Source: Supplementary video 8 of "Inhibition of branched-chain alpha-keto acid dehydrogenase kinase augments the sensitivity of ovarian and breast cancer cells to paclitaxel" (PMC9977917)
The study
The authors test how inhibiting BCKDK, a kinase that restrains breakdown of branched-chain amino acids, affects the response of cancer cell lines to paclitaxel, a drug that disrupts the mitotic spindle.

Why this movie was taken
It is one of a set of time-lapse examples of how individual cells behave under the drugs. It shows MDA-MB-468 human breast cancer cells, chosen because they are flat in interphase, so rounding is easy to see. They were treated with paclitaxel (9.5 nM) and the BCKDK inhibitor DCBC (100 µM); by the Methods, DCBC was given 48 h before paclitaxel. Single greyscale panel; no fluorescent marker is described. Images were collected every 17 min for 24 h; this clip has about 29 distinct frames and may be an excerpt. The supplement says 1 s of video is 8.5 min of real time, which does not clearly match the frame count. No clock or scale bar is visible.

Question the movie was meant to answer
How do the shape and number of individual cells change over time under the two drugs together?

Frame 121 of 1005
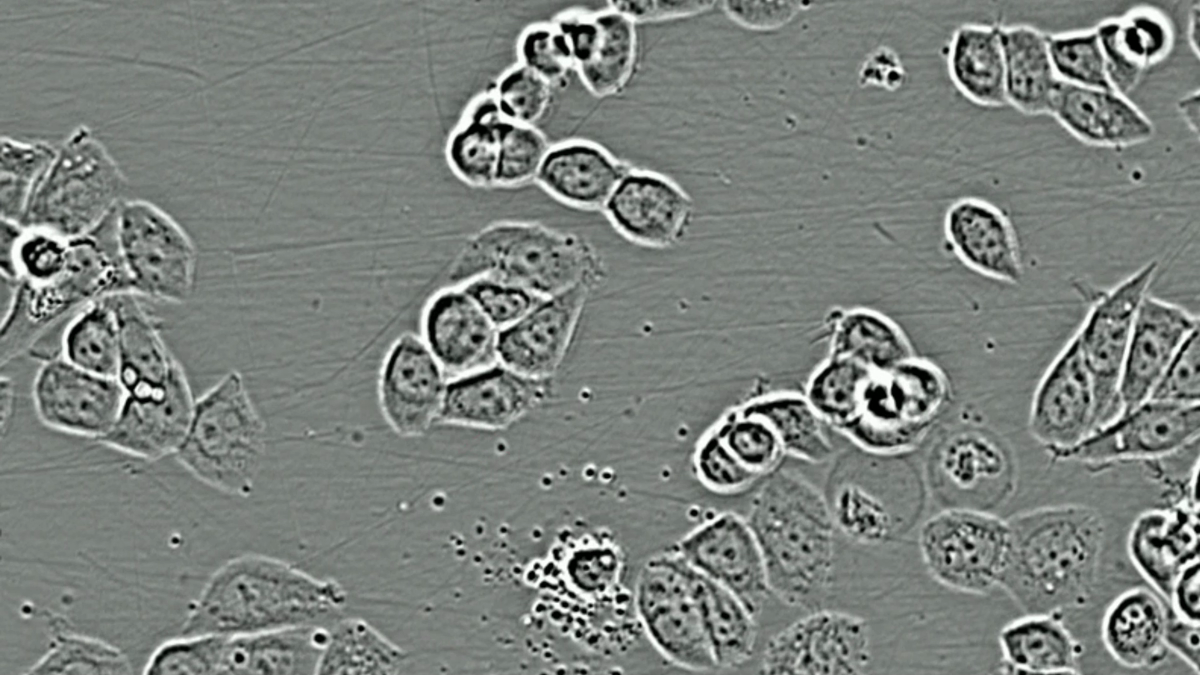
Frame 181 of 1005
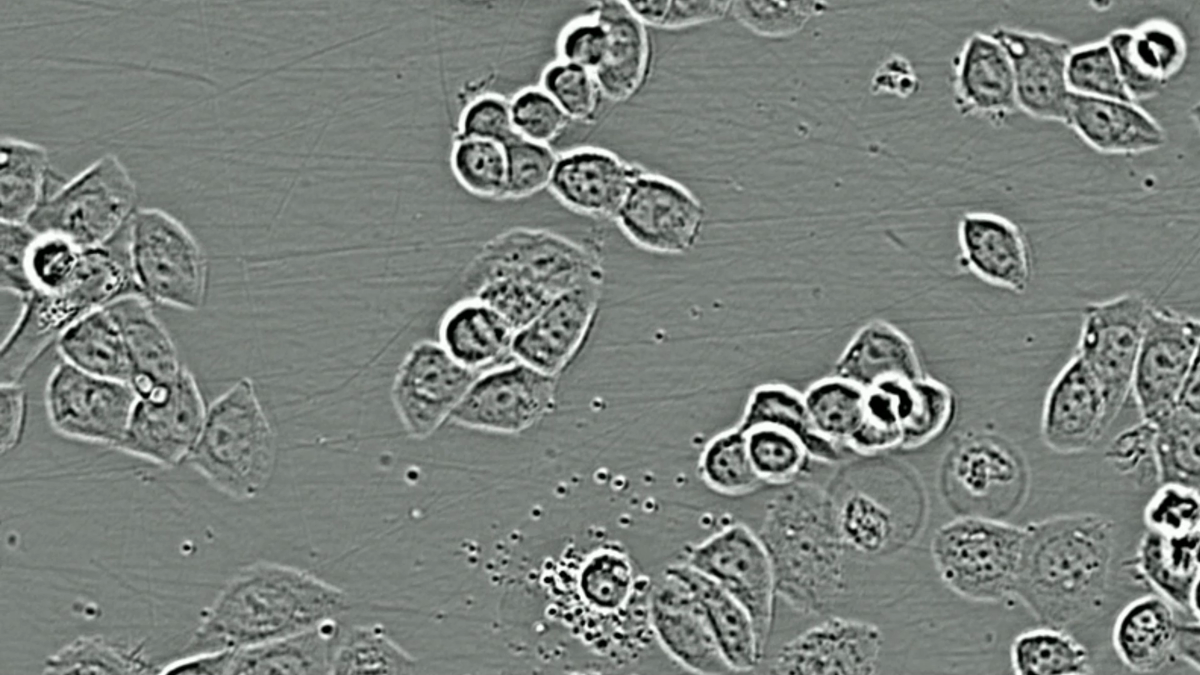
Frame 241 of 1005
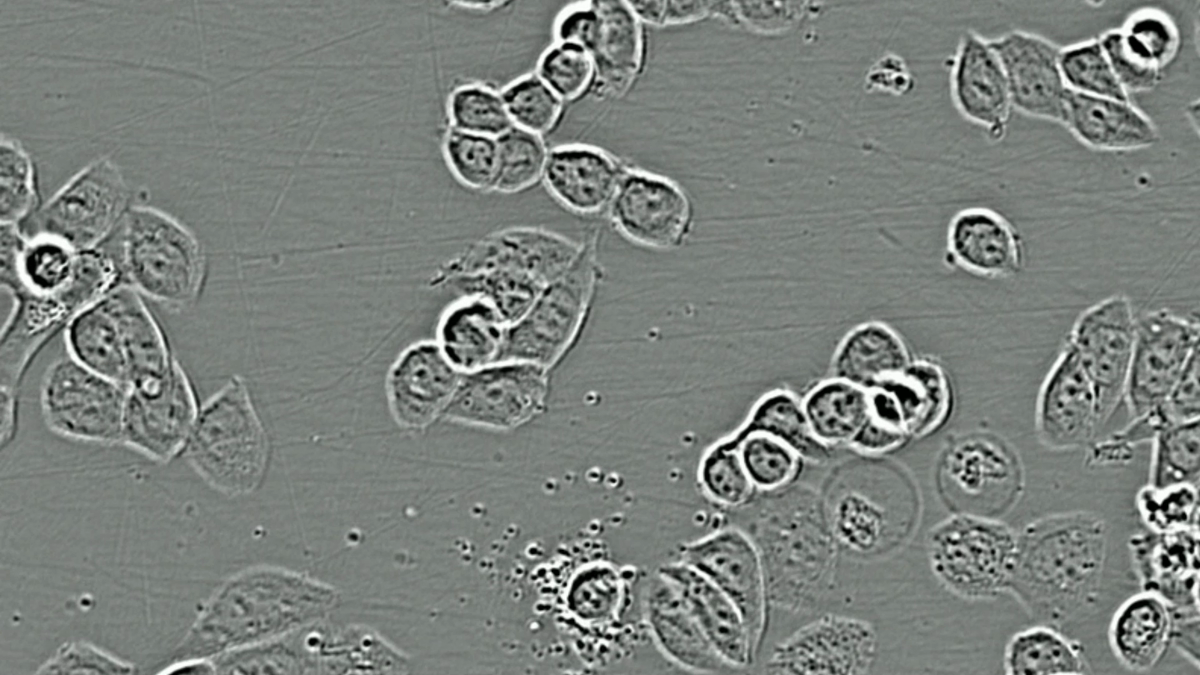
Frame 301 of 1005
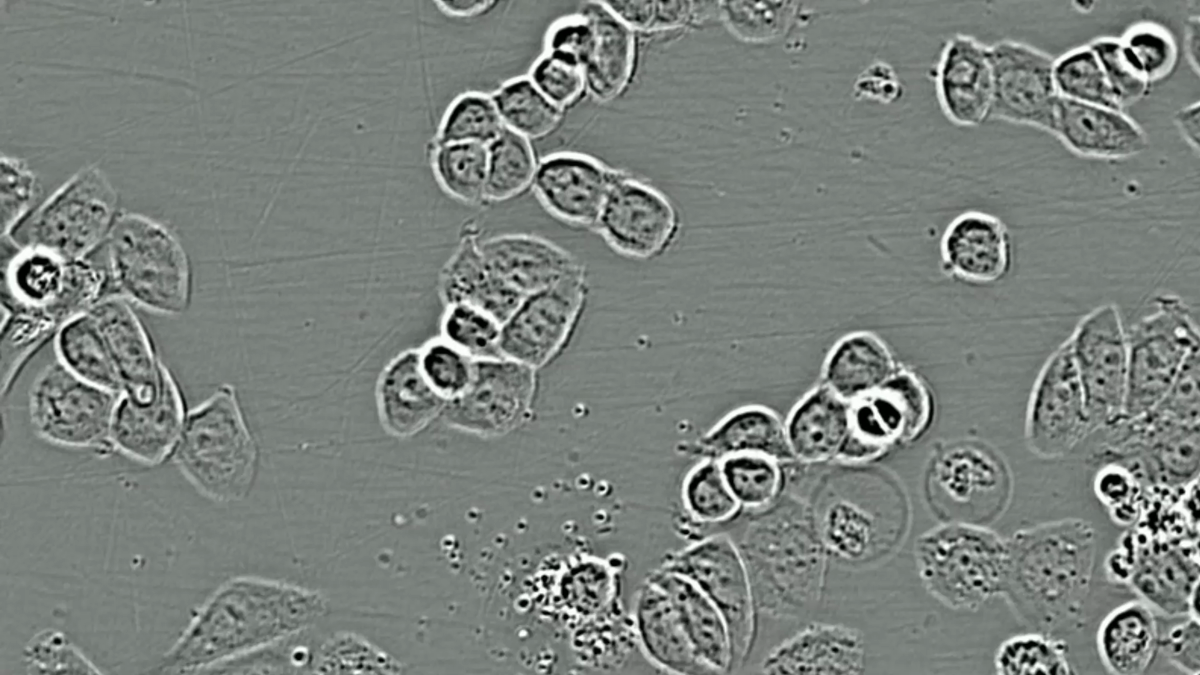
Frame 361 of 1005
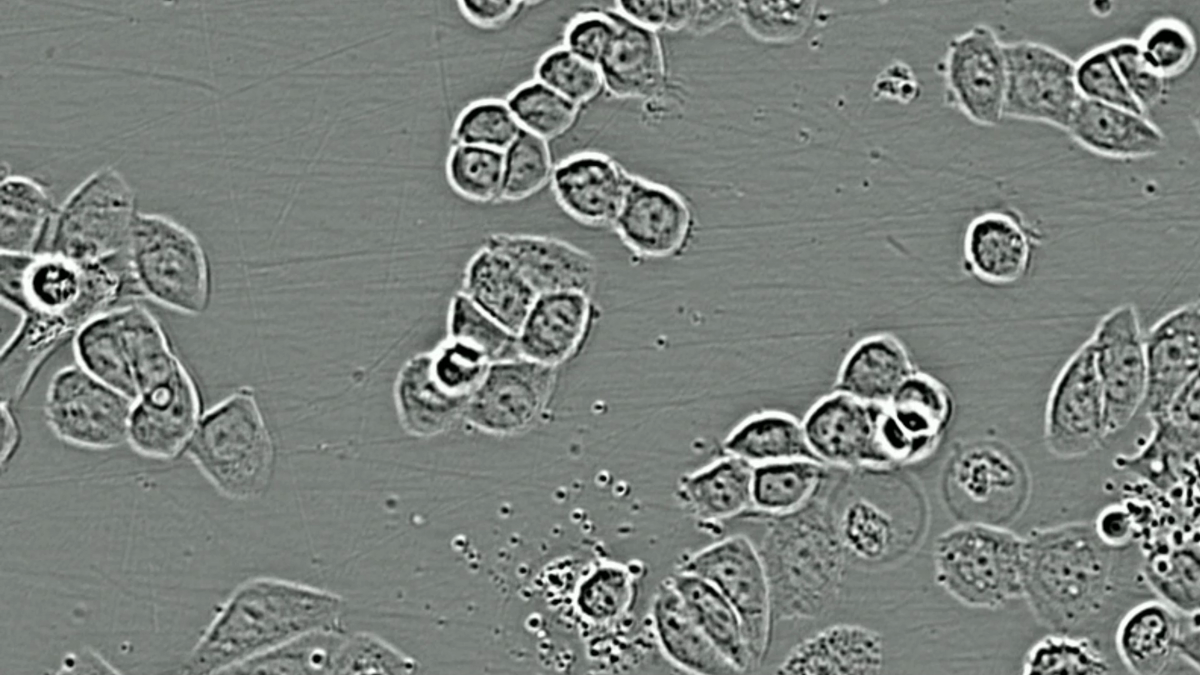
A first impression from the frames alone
Two-halved contents become a ring, then clumps, and the cell then flattens undivided: stalled or reversed cleavage versus slippage. The frames show a ball with dark contents in two halves across a bright line at 121-361. It has ring-like contents at 481, clumps at 541-661, and is replaced by one thin cell at 721. Known biology: simple slippage needs no two-part stage, whereas failed cytokinesis or a ring-shaped chromosome array viewed along the spindle axis could give these images. Inference: the order suggests attempted separation followed by collapse, which would make a binucleate or tetraploid cell. A ball rotating in place, or overlap with the compact cell beside it, could mimic the sequence.

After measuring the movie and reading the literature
Split-looking ball probably overlaps neighbours, flattens whole
One bright round cancer cell that seemed to be trying to divide was more likely one undivided cell lying against its neighbours, whose edges show through it as lines, and it then spread out flat with one visible nucleus-like outline.

What cannot be settled comes first. This movie has no DNA or membrane marker and no z-sections, so neither mitosis nor a furrow can be tested directly. A control I could run gave only weak support. What follows concerns one cell, and one similar cell in another movie.

The first reader saw a bright ball whose dark contents split, formed a ring, clumped, and ended as one thin cell. Those images are there, but the order is not: a ring is present at 1 and 61, three pieces at 421, and a line returns at 601 on the side facing a neighbour. By eye, the line meets a neighbour junction or border in 7 of 9 line-bearing stills; a profile confirmed this in 1 of 2 stills tried. The ball scored split in 8 of 9 stills while surrounded by cells and in 1 of 3 when less so. This favours neighbour borders seen through the ball.

Against this, 301-341 looks like a real doublet and the line at 341 is not seen outside the ball. Across four movies, split-looking contents were scored in 108 of 320 surrounded, 27 of 156 partly surrounded and 11 of 45 isolated ball-stills. Isolated balls can therefore look split from internal structure alone, and I lowered overlap to about 65%.

The flattening is seen and abrupt: the bright-halo fraction drops from 0.46 to 0.02 in one step. I first thought this was lysis. The persistence test was indecisive (0.82-0.83, against 0.92-0.97 for ghosts and about 0.3-0.8 for others). In video 11, one ball with lines continuous with a neighbour's edge also became a pale cell in one step, then kept changing shape like a live cell. The final cell here has one rounded nucleus-like outline, not two, which speaks against the binucleate product predicted. Why it had rounded is untested.

The paper already scores "rounded then flattened", "reversed cytokinesis" and "lysis". In this line, reversal is 2 of 100 cells under both drugs and about 10 of 100 under paclitaxel alone (plotted in S7). Slippage and furrow regression have been told apart elsewhere with a DNA stain. No new biology is left. The remaining point is a caution: a round cell touching neighbours can look divided in transmitted light, and I have not measured how often that would mislead a scorer.

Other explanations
1. Reversed cytokinesis to one cell, about 12%. For: doublet look at 301-361; a class the authors score (2 of 100 cells in map S19). Against: three parts at 421, ring before halves, lines meeting neighbour borders in 7 of 9 stills, one nucleus-like outline afterwards.

2. Internal structure of one round cell (vacuoles, chromosomes, folds) with rolling, about 20%. For: 11 of 45 isolated ball-stills score split. Against: lines run to junctions here.

3. For why it was round (compatible with overlap): mitotic slippage about 35%, non-mitotic rounding and re-spreading about 40%, otherwise unknown. For slippage: the drug and 12 round stills (at least about 3 h, onset unseen). Against: single smooth outline with nucleolus-like dots soon after, while the paper expects multinucleate cells. No marker separates these.

4. Lysis to a ghost, about 15%. For: abrupt halo loss, low contrast, debris and ghosts nearby. The patch re-matches itself at 0.82-0.83 (0.52 across 881 to 821), fixed ghosts 0.92-0.97, live or granular cells about 0.3-0.8: not decisive. Against: faint lamella edges, and the video 11 counterpart kept changing shape over 9 further stills.

5. Two stacked cells or a daughter pair, about 5%: only one body remains.

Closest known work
PMC9977917 (opened; the source): nearest. Same drugs, cell line and outcome classes, including rounded then flattened and reversed cytokinesis. Nothing new is left as biology; what is left is a scoring caution from one cell plus one matched case.

PMC8197973 (opened): HeLa S3, Aurora B inhibitor plus OSI-906; bright-field plus Hoechst every 5 min separates slippage (47.5%) from cytokinesis failure with furrow regression (12.5%). Same two fates as the first reader's alternatives; different drugs, and a DNA marker that this movie lacks.

PMC5505699 (opened): taxol increases mitotic de-adhesion, rounding and penetration into neighbours (16HBE; MCF7). Same setting of a rounded cell against attached ones; here no engulfment is seen and the cell spreads again.

PMC3006339, PMC7893169 (search openings only): slippage versus death in antimitotic arrest.

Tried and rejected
- Lysis as lead: persistence test indecisive; the video 11 counterpart kept changing shape. Kept as a rival.
- Sudden-loss search: 14 hits in four movies, most from moving cells or poor registration, one real match in video 11. It missed the main event, a known positive, so neither the count nor the negatives are a rate.
- Split-versus-surroundings control: 108/320, 27/156, 11/45. Not a steady rise with contact, so it does not establish overlap as a general cause. It also misses the visible lines at 101 and 641.
- Line profile at 281 blurred by halo.
- Literature searches for furrow regression, ghosting and entosis gave nothing nearer than the source.

